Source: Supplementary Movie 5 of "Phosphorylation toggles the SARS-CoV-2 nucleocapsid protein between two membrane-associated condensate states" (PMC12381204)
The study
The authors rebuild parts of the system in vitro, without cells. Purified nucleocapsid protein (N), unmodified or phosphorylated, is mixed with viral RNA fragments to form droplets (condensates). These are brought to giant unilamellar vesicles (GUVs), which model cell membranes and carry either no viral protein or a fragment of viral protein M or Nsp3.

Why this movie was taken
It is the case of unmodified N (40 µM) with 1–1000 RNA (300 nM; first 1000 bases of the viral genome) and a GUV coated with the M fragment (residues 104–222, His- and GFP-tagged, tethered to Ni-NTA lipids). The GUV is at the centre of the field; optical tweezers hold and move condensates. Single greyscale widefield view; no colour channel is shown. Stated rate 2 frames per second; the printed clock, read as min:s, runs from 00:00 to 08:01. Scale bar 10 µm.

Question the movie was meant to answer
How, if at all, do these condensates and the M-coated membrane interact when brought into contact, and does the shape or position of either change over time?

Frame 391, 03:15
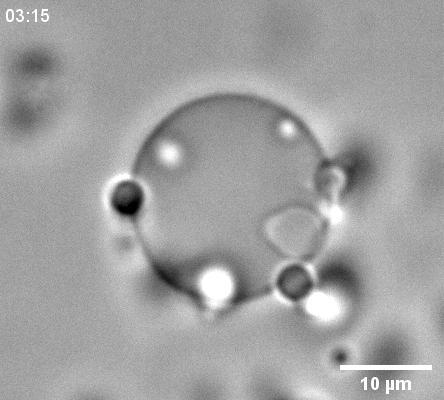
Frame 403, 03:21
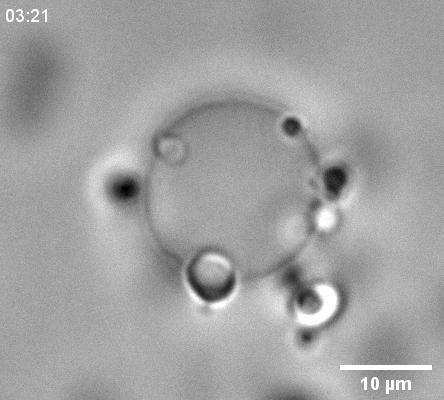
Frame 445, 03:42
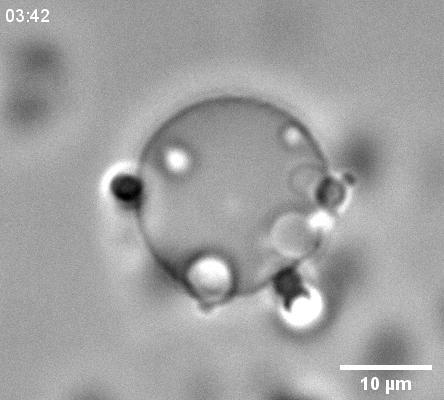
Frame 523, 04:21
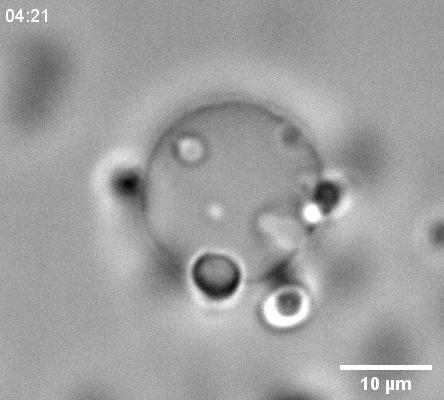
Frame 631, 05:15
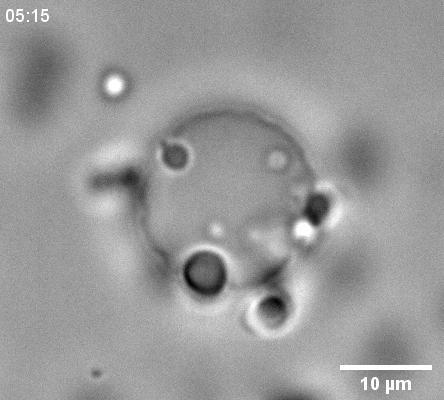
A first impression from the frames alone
A round bridging condensate turns into a prong, then a wedge, then a cap, as if it wets the gap between the membrane and the next condensate. Seen: the bridging body is round at 02:34 and 03:15. It looks pronged or star-shaped at 03:42, is a dark triangular wedge flush with the membrane by 04:21, and from 07:17 forms a dark cap running into the arc around the end body. Focus changes from 03:15 to 03:21, but at 03:42 the plane is back near that of 03:09-03:15 and the body still looks angular. Inference: this condensate may be spreading along M and over its neighbour, while the others keep round outlines. If so, the dark arc read in Note 19 as a membrane cup could partly be spread condensate. It would also be an exception to the summary's statement that condensates do not visibly spread. The opposite reading is also possible: membrane is drawn up as a tent around a bead that has left focus.

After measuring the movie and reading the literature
Apparent droplet prong is mostly a focus effect
In one movie, a virus-protein droplet stuck between a model membrane and another droplet looks pronged or round depending largely on the depth being viewed, and its later dark wedge was never filmed at the depth where the droplet had looked round, so spreading is not shown.

First, what could not be tested. There is no focal stack or labelled N, and after 03:45 the microscope never returns to the plane where the bead looked round. The content and true shape of the late wedge are unknown. Everything below concerns one bead in one movie.

Two condensates hang in a chain from an M-coated vesicle. The first reader saw the inner one go from round to pronged to wedge to cap, and suggested spreading. The shapes exist, but not in that order: the prong is already present at 02:51-03:14, disappears at 03:15-03:19, and is back at 03:20.

Using fixed background objects as a focus ruler, all 5 measured frames at the upper plane between 02:51 and 03:47 are round and none of the 51 others is. Frame 445 (03:42), the angular frame cited, matches pronged frame 401, not the round ones. One second later the background matches 03:19 closely and circularity is 0.87 against 0.91. So the argument that the bead was angular at the same plane mostly fails.

Some measurements go against a pure focus reading. The prong first appears between frames 341 and 343 with no change in background plane, so chain tilt, or a real change later reversed, is needed. At the matched pair a slightly square outline remains, and the bead's surroundings changed more than the left condensate did, although the bottom condensate changed as much. The correlation with focus is moderate, 0.56 to 0.68.

The wedge grows out of a smear from about frame 455 to 590 at nearly steady background focus, so something moved or deformed. Membrane enters both its corners and later continues into the arc, while the end body is drawn inward. I infer membrane tented around an off-plane bead. The left condensate, outside this chain, also becomes angular with a cusp at the late plane.

None of four other movies shows such a wedge in sampled frames, but none has N with M. Movie 4, pN with Nsp3, shows what spreading looks like; Movie 3 shows a bead looking flattened as it leaves focus.

The paper reports binding and wrapping for N on M and shows this chain in Fig. 2e without comment; GFP there is too coarse to decide. Supplementary Fig. 4 repeats N with M at three cholesterol levels without a resolvable wedge. Bridging and engulfment by vesicles are known, as is optical distortion of condensate shape.

Verdict: the prong is mainly a viewing effect; the wedge is real as an image but ambiguous; spreading is unsupported, not excluded.

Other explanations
1. The bridging condensate slowly spreads along M or into the gap (about 17%). For: residual change at 447, wedge growth at near-constant focus, M partitions strongly into N condensates (9.8). Against: the prong-to-round reversal within seconds; no in-plane view of the bead later; real spreading in Movie 4 looks different, lens-shaped layers along the contour, though that is pN with Nsp3; no conspicuous GFP at the smear in Fig. 2e, a weak test because the panels are coarse.
2. Partial coalescence with the end body (about 10%). For: contact and centres about 2.5 px closer at 447 than 399. Against: the end body's dark core changes immediately with refocusing, so its growth is not a volume.
3. Compression noise or splicing: rejected; the wedge persists for minutes and in averaged frames.

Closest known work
PMC12381204 (source, opened): same movie, binding and wrapping; not this bead.
PMC10203268 (opened), nearest: partial wetting, engulfment, and a vesicle bridging several condensates, in glycinin and PEG/dextran, with slow contact-angle change. Same kind of geometry; differs in protein, M tether and imaging. Left as new: only the untested idea that an N condensate itself becomes a meniscus between M membrane and a second condensate.
PMC11919390 (opened): optical aberrations distort apparent condensate shape; confocal on supported bilayers.
PMC9965763, PMC11187966, PMC9899248, PMC7820290: search results only, not opened.

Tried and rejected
Dark-pixel area in a fixed box: confounded by the end body and the plane. Wedge segmentation at two thresholds: the mask usually merged wedge and end body, no trend claimed. GUV circle fit: radius jumped from about 10.3 to 8.3 µm, unreliable across focus and dark bodies, no shrinkage claimed. GFP in Fig. 2e as a test of wedge content: too coarse. Circularity depends on a mask that can include the prong and neighbouring membrane, so it measures the dark outline, not the bead alone.

